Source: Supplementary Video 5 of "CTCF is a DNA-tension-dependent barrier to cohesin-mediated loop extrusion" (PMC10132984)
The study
The authors use single-molecule imaging in vitro, with no cells in view, to test how the DNA-binding protein CTCF affects DNA loop extrusion by human cohesin. A 31.8 kb DNA with one CTCF site about 9.7 kb from one end is tethered at both ends in a flow cell, then given CTCF and cohesin (both purified from HeLa cells), recombinant NIPBL-MAU2 and ATP at 37 °C, and imaged without buffer flow.

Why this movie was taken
It follows one DNA that already carries a loop. Red is DNA (Sytox Orange); a loop appears as a bright spot, brighter when larger. Cyan is CTCF (JF646). Left: clock and side and top cartoons (cyan arrow tip is CTCF's N-terminal side; not to scale). Middle: image strips for DNA, CTCF and merge. Right: their full kymographs, above plots of loop size (red), loop-CTCF distance (white), and loop and CTCF positions (red, cyan). Authors' text runs along the top. Frames are 0.4 s apart, 0 to 108.4 s. Scale bar lengths are not stated for the movie (2 µm in the related figure).

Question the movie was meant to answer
How do the loop's size and position, relative to CTCF, behave over time?

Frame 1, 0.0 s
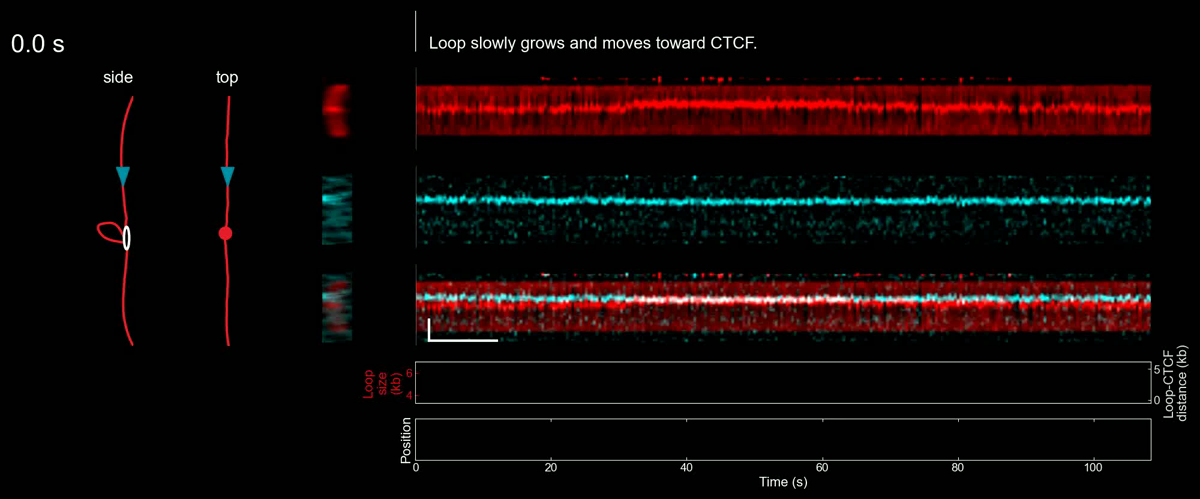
This is a minimal loop-extrusion system: one 31.8 kb DNA held at both ends, CTCF on its site, and cohesin, which is unlabelled here and is inferred from the loop it holds. From other work, NIPBL-MAU2 activates cohesin's ATPase, and cohesin uses ATP cycles to reel flanking DNA into a growing loop. Because the ends are fixed, DNA entering the loop must come from the slack outside it, so growth should raise tension and oppose this weak motor. In cells, cohesin tends to stop where it meets CTCF's N-terminal side, and those stops help set loop and domain boundaries. The experiment asks what a single encounter does: whether cohesin passes, stalls, reverses or lets go.

At time zero, cohesin already holds a loop, seen as extra Sytox Orange signal concentrated at one point on the tether. CTCF sits about a third of the way from one end, as expected for its site. The loop lies close by, on the longer DNA arm, and the cartoon places it facing CTCF's N-terminal side. The two signals are adjacent but still offset at the start of the kymograph, so cohesin has probably not reached CTCF. The authors' label says the loop is slowly growing and approaching; the size and distance traces, still empty, will test that.

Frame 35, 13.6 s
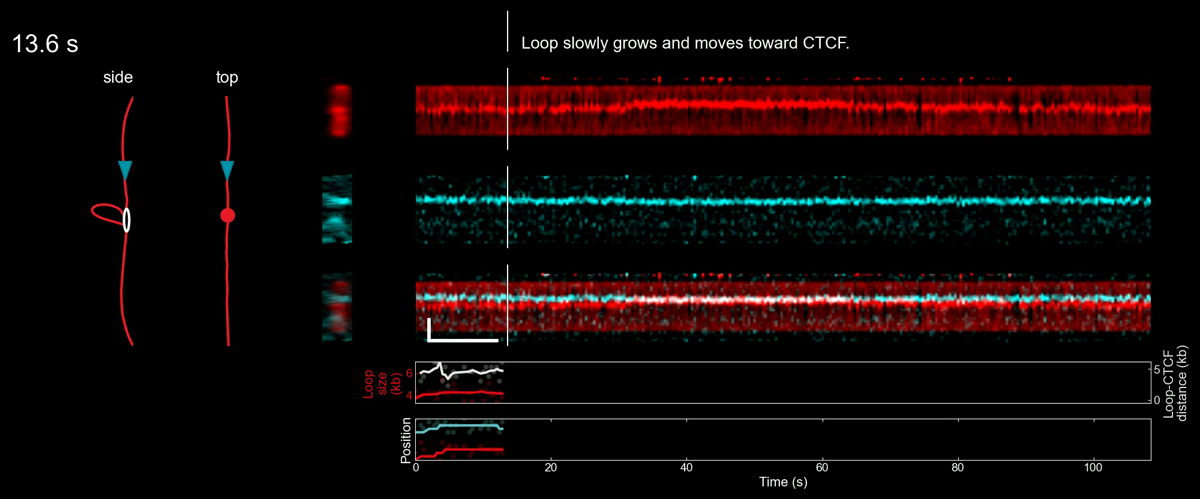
Cohesin still holds its loop short of CTCF and has reeled in no clear amount of DNA. The smoothed loop-size trace climbs from just under 4 to about 4.2 kb in roughly the first 5 s and then stays nearly flat, but the individual-frame values behind it already scatter around 4.2-4.4 kb at the start. The loop-CTCF distance mostly wobbles around 4-5 kb, with one brief peak near 6 kb at about 3.5 s, so the approach named in the authors' label is not yet evident. The smoothed loop and CTCF positions shift together early on, toward the DNA end nearer CTCF, yet the kymograph bands do not make this shift. Both it and the early size gain are therefore probably effects of smoothing at the start of the record, not cohesin or CTCF moving.

The plateau could be a pause between extrusion steps or cohesin working against DNA tension, which is not measured here. Direct contact with CTCF is an unlikely cause, because several kilobases still separate them.

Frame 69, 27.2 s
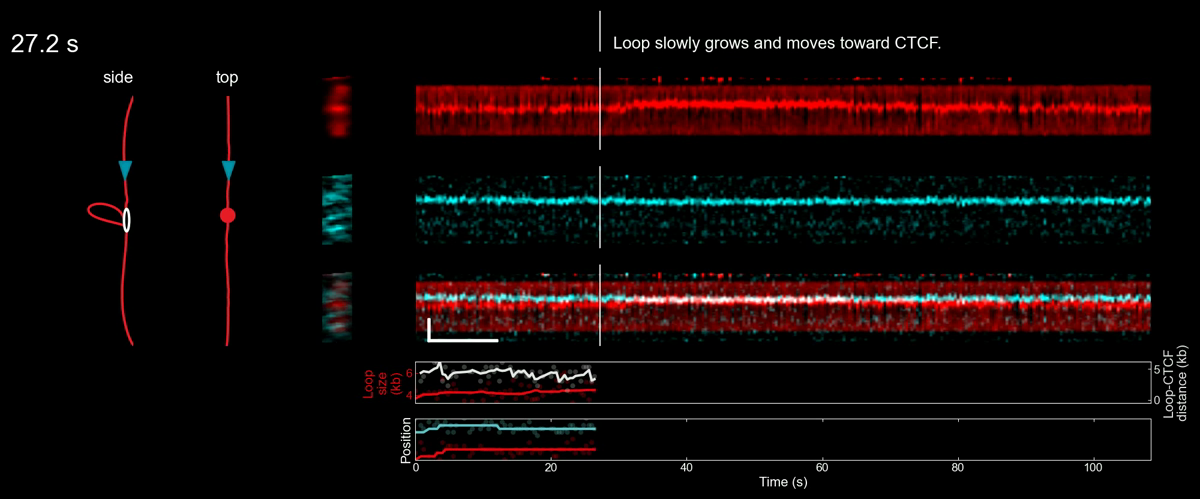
Cohesin is still short of CTCF, reeling in DNA very slowly, and the gap between them now begins to narrow. The loop rises from about 4.2 to 4.5 kb, with a small upturn near 17-18 s. Loop-CTCF distance, steady near 4.5-5 kb at first, then fluctuates mostly between about 3 and 5 kb. This is the first modest support for the approach named in the label, although the scatter is nearly as large as the change.

The loop's smoothed position stays flat while CTCF sits slightly nearer to it after a small shift at about 12 s. That does not mean CTCF slid: cohesin could draw bound CTCF closer by reeling in the DNA between them. The gap appears to lose more DNA than the loop gains, so noise, or some DNA slipping out on the far side, may contribute.

Growth of roughly 20 bp/s is far below the 0.5-1 kb/s reported for cohesin at low tension. DNA tension or long pauses could explain this.

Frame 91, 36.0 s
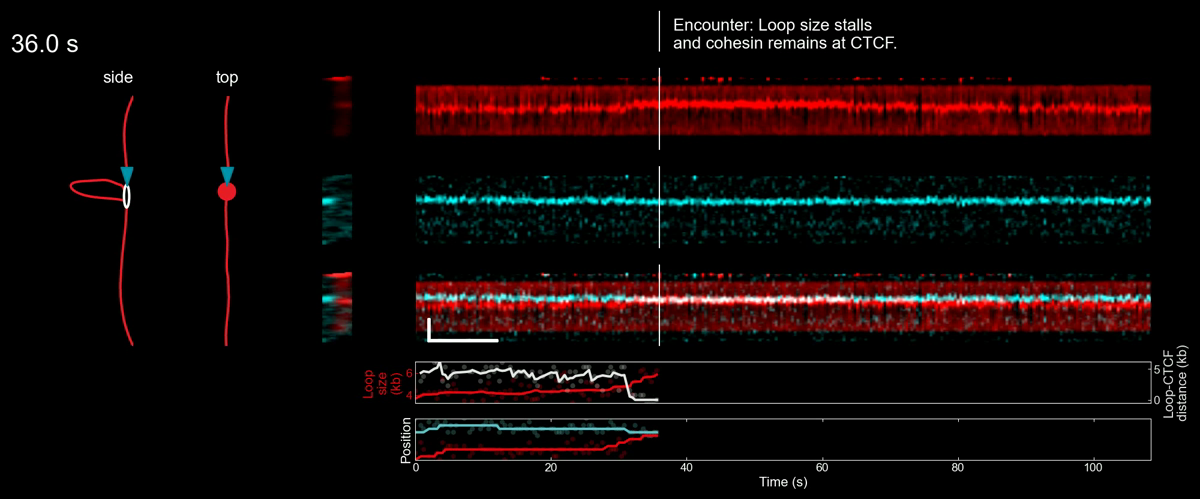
Cohesin reaches CTCF in this interval, arriving from the N-terminal side as the cartoon orients it. After staying near 4 kb, the loop-CTCF distance collapses to about zero between roughly 31 and 33 s and stays there, while the loop signal comes to overlap CTCF. "Zero" means closer than the optics can resolve, so the overlap fits contact without proving it.

The loop also grows from about 4.5 to nearly 6 kb, several times faster than before, so cohesin was not permanently stalled by tension. The DNA signal shows where this DNA came from: the arm on CTCF's side dims by about as much as the loop brightens, roughly 2 kb each, while the far arm keeps its signal to within about 0.6 kb. Cohesin therefore reeled mainly from the flank that holds CTCF, drawing the two together while CTCF itself shifts only slightly. The 4 kb fall in distance probably overstates the DNA moved, because overlapping spots read as almost zero, although a small slippage on the far side is not excluded.

The label's stall is not yet clear, because the smoothed size trace still rises after the gap closes. Individual-frame values are already near 5.7-6 kb by about 34 s, so much of that late rise is probably smoothing.

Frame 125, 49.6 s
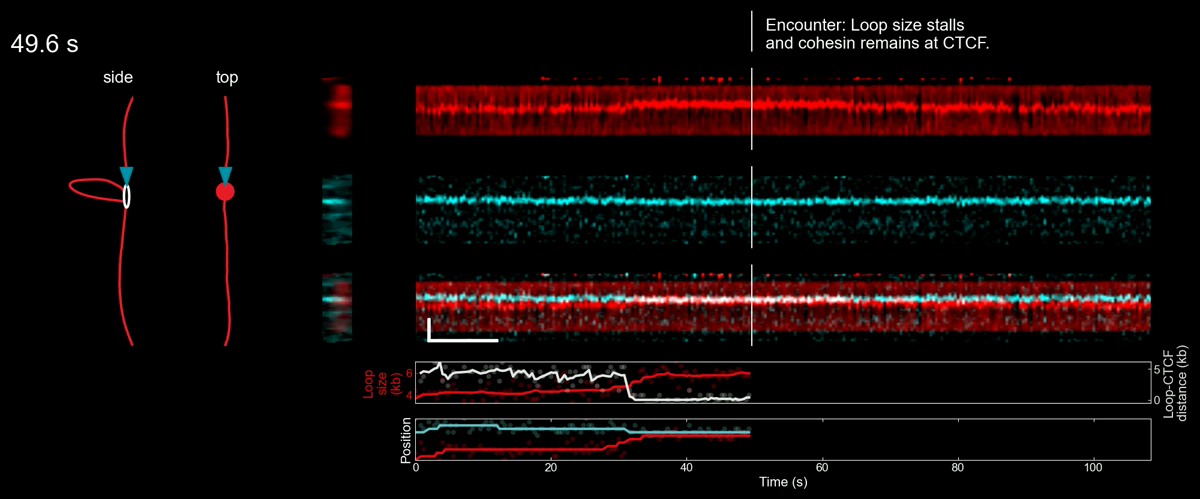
Cohesin now holds its loop at CTCF without enlarging it, so the stall in the authors' label becomes visible. The loop-size trace levels off near 6 kb by about 38 s, roughly 5 s after the gap closed, then stays flat to within its scatter. Loop-CTCF distance stays close to zero, and both position traces run flat and parallel, so cohesin neither backs away nor visibly moves on.

During the approach the DNA came mainly from CTCF's flank, and CTCF now stands on that flank. The far arm is still free but does not visibly lose DNA, so the loop could stop simply because its one supply is blocked and cohesin has not switched sides. In other work, CTCF's N-terminal region binds cohesin's STAG (SA) and SCC1 subunits (PMC7566886), and such contact probably anchors the complex here. DNA tension, raised by the extra kilobase or so in the loop, could contribute to the arrest; this loop also nearly paused earlier, far from CTCF. Balanced gain and slippage would look the same. Overlap alone also cannot exclude CTCF having been drawn into the loop.

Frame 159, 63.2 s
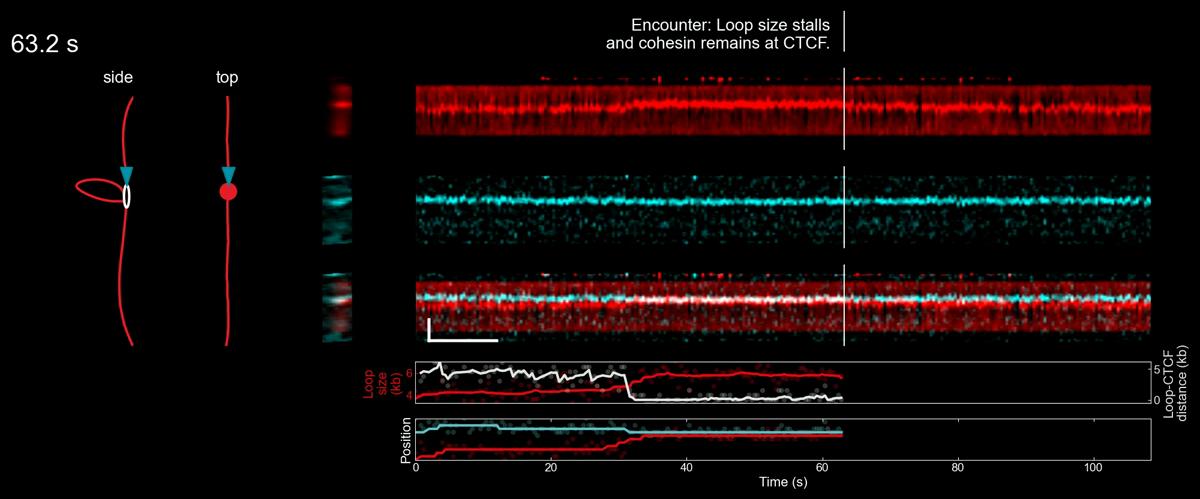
Cohesin stays parked at CTCF with no net reeling, so the stall has lasted about 25 s and the co-localization about 30 s. The loop holds near 6 kb, and its distance to CTCF stays close to zero with only brief excursions below about 1 kb. At the pre-encounter crawl of roughly 20 bp/s, the plateau should have added about 0.5 kb, but the loop-size trace is flat. It turns down in its last second or so, too briefly to tell the start of DNA loss from scatter.

Cohesin also does not lose the loop, so it must still grip DNA on both sides. Activated cohesin hydrolyses about one or two ATP per second in bulk assays, so it probably either cycles here without net gain or has its cycle slowed; the movie cannot tell which. The loop's small, steady offset toward the side it came from weakly favours cohesin sitting at CTCF's N-terminal face over having passed it, although imperfect channel alignment could produce the same offset.

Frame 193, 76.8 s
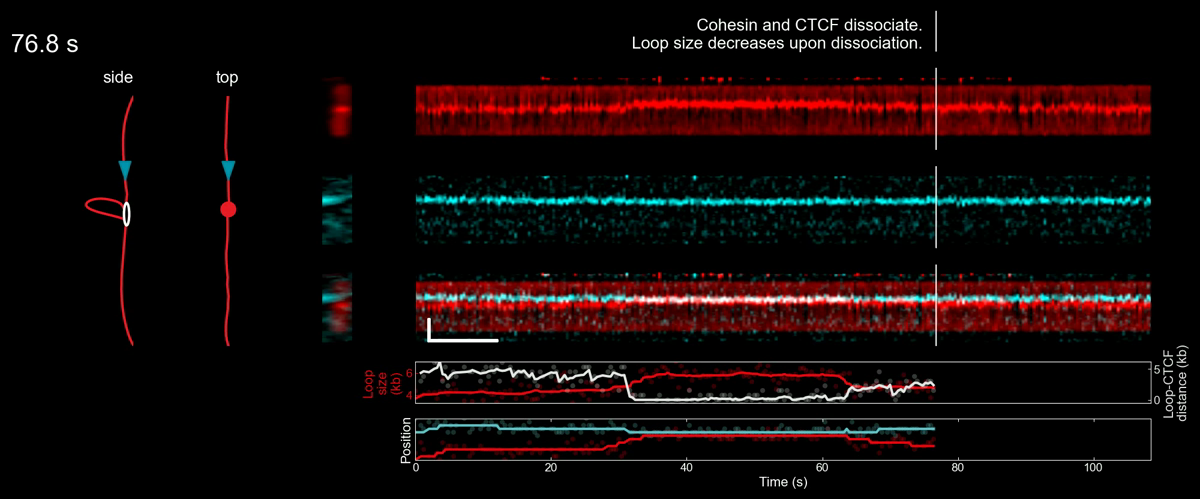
Cohesin loses its hold at CTCF but not its loop: the two separate at about 64 s, after some 32 s together, and DNA escapes from the loop. Loop size falls from nearly 6 to about 4.8 kb within roughly 4 s, starting at about 62 s, then levels off, while the distance jumps from near zero to about 2 kb and later drifts toward 2.5-3 kb.

CTCF stays bound near its site, so "dissociate" means from each other. Because the loop retreats toward the side it came from, cohesin probably never passed CTCF.

The DNA goes back to the flank it was reeled from: the arm on CTCF's side regains about 1 kb of DNA signal, the loop loses about 1 kb, and the far arm shows no clear change. Slippage on CTCF's side, perhaps driven by DNA tension, would do this, both shrinking the loop and reopening the gap. The gap trace gains somewhat more than the loop loses, so some sliding is possible but not needed within the scatter. The smoothed size trace turns down slightly before the gap opens, but the smoothing is too coarse to say whether losing contact caused the slippage or slippage broke the contact.

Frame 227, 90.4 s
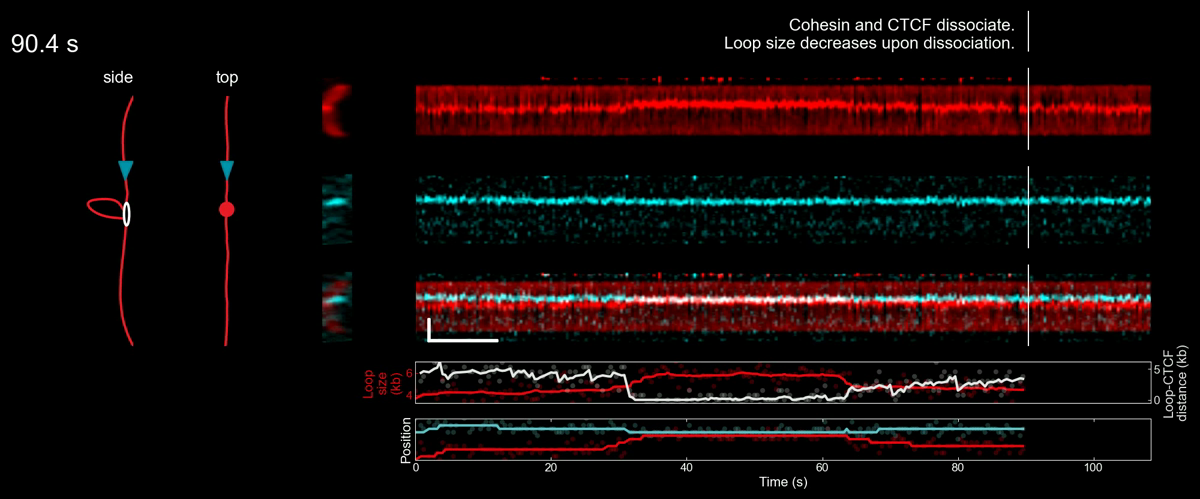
Cohesin keeps a smaller loop and edges slowly away from CTCF, without returning or resuming net reeling. Loop size falls only slightly, from about 4.7 to 4.5 kb, so the rapid DNA loss ended soon after separation and cohesin still holds the loop. The distance to CTCF peaks near 4 kb at about 79 s, drops abruptly, then creeps up to more than 3 kb. The spike is probably thermal fluctuation or localization error, because neither smoothed position follows it. The slow rise looks more lasting: the gap averages about 2.9 kb in the first half of the interval and 3.3 kb in the second, and the loop and CTCF bands move apart in the kymograph. The scatter is still large, so this is only modest evidence for further slippage or sliding.

Loop size and gap are now approaching their pre-encounter values, so most of the gain made during the approach has been undone. In other work, cohesin can switch the flank it reels from, but a switch should make the loop grow here, and it does not. The tether also bows sideways in opposite directions, so it retains slack; high tension is therefore a less convincing sole explanation for this pause.

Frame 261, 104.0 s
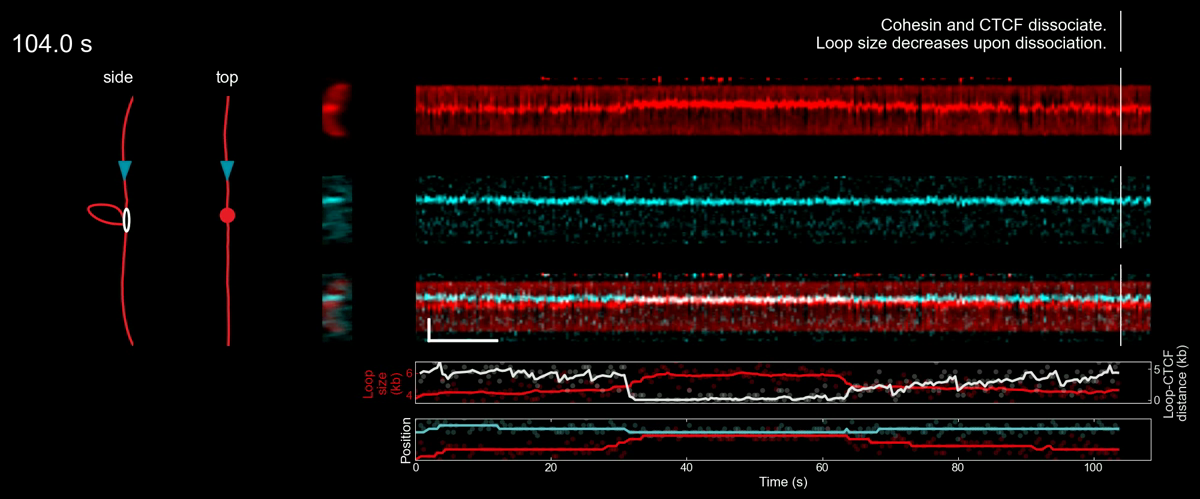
Cohesin stays away from CTCF while keeping nearly all of its remaining loop, so the separation has lasted about 40 s without a second encounter. Loop-CTCF distance rises twice to about 4.5 kb near 91 and 94 s, falls back to about 2.5 kb near 95 s, then climbs to a brief peak above 5 kb near 102 s and ends near 4.4 kb. On average the gap is now close to 4 kb. The smoothed loop position wavers near 92-94 s and settles slightly farther from CTCF, whose own position stays flat.

The loop meanwhile stays near 4.4 kb. A gap that widens while the loop keeps its size would fit cohesin sliding with its loop, or taking in far-flank DNA while losing DNA near CTCF. Both would move DNA from the far arm to CTCF's arm, and the DNA signal of the two arms changes too little here to show it, so the slow widening remains unexplained.

Size and gap are now close to their pre-encounter values. In this molecule, CTCF therefore stopped cohesin temporarily, and the loop gain made around contact was largely lost once they separated. One trace cannot show that losing CTCF caused the shrinkage.

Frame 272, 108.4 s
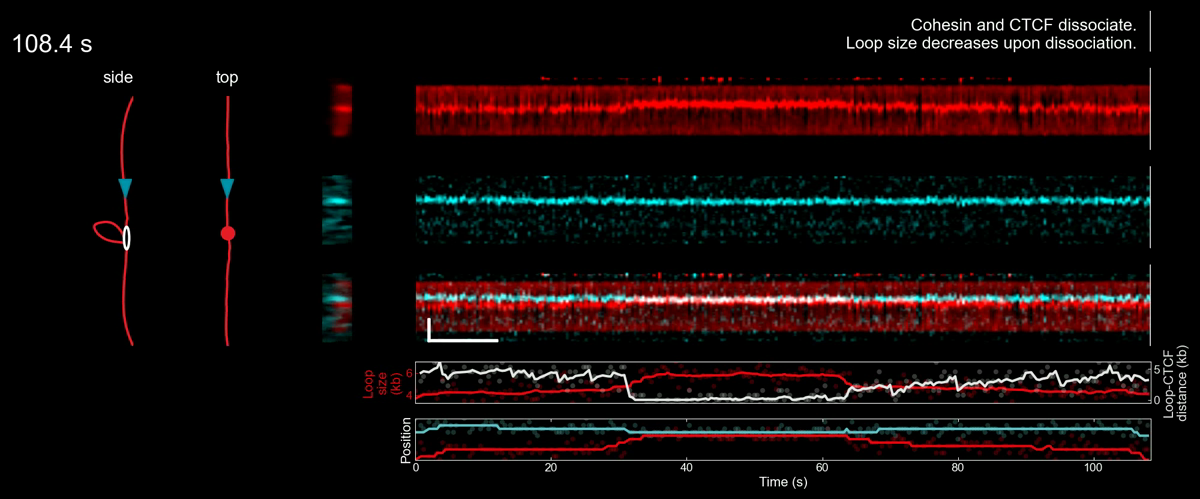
Cohesin ends the movie still holding a loop of roughly 4.4 kb, about 3.5-4 kb from CTCF, with no resumed growth or second encounter. The gap narrows from about 4.5 kb, so the peak near 102 s was mostly fluctuation, but the average gap remains wider than just after separation.

In the last few seconds the smoothed size trace dips by a few hundred base pairs and the loop and CTCF position traces both step the same way, away from the DNA end nearer CTCF. The individual-frame values and the DNA band do not follow: loop sizes still scatter around 4.4-4.5 kb and the loop keeps its place along the tether. These last changes are therefore probably effects of smoothing at the end of the record, the mirror image of those at its start, and not a final loss of DNA or CTCF moving along it.

In this molecule, CTCF held cohesin for about 32 s without permanently blocking it, and cohesin kept a smaller loop for about 44 s afterwards. Contact and DNA grip are therefore separable, although one trace cannot show whether CTCF itself stabilized the larger loop.

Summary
Cohesin, activated by NIPBL-MAU2 and fuelled by ATP, holds a DNA loop that it can enlarge by reeling in flanking DNA. Both DNA ends are fixed, so growth uses up slack and should raise tension against this weak motor. Cohesin is unlabelled and is inferred from its loop.

From 0 to about 28 s, the loop grows only from about 4.2 to 4.5 kb, staying roughly 3.5-5 kb from CTCF on its N-terminal side, as the cartoon draws it. From about 28 to 33 s, cohesin closes the gap, reeling mainly from the flank that holds CTCF, and by about 38 s its loop approaches 6 kb. It then stays at CTCF without net growth until about 64 s, some 32 s after contact began. The two separate, CTCF remains on the DNA, and the loop loses about 1 kb within 4 s, most of it back to CTCF's flank. Cohesin keeps a loop near 4.4-4.5 kb and the gap slowly widens from about 2 to nearly 4 kb by the time recording ends at 108.4 s.

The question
The loop grows slowly, joins CTCF, stalls there, then separates and shrinks. The 27.2 s frame shows the slow phase. The 63.2 s frame shows the rapid approach and the plateau, with distance near zero. The 90.4 and 108.4 s frames show separation, shrinkage and no second encounter.

For this molecule, the movie answers the question clearly: size and position change together at both the encounter and the separation. It answers only partly what CTCF does to cohesin. Overlap does not prove contact, tension is not measured, and one trace cannot establish cause or show whether the opposite CTCF orientation behaves differently.

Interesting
First, the DNA appears to move in and out of the loop on one side. At the encounter CTCF's arm loses about 2 kb of DNA signal, the loop gains about 2 kb and the far arm hardly changes; at the separation about 1 kb returns to CTCF's arm. The distance trace falls by 4 kb at the encounter, probably an overestimate because overlapping spots read as zero. Confidence is moderate, since the display saturates at the loop. Labelled cohesin and fixed DNA landmarks on both flanks would track each kilobase.

Second, the loop falls back close to its pre-encounter size and then nearly stops shrinking. Perhaps reeling and slippage balance near this size at this tension, and CTCF holds the loop above it. This is a guess from one molecule. Another molecule in the same study (its Video 1) shrank at its last release but kept most of its loop at an earlier one, so losing CTCF need not shrink the loop. Varying end-to-end distance or applying a known force should shift the resting size, and a CTCF mutant unable to bind cohesin should not hold the larger loop.

Third, cohesin does not turn to the free flank when CTCF blocks the one it was reeling from. CTCF may simply cut off that supply, contact may arrest the whole complex, or tension may. Confidence is low. In another molecule of the study (its Video 4) the loop kept growing at CTCF, which its authors call a direction switch, so staying stalled is not the only outcome. Imaging at lower tension and measuring ATPase activity of CTCF-bound cohesin would help separate these.

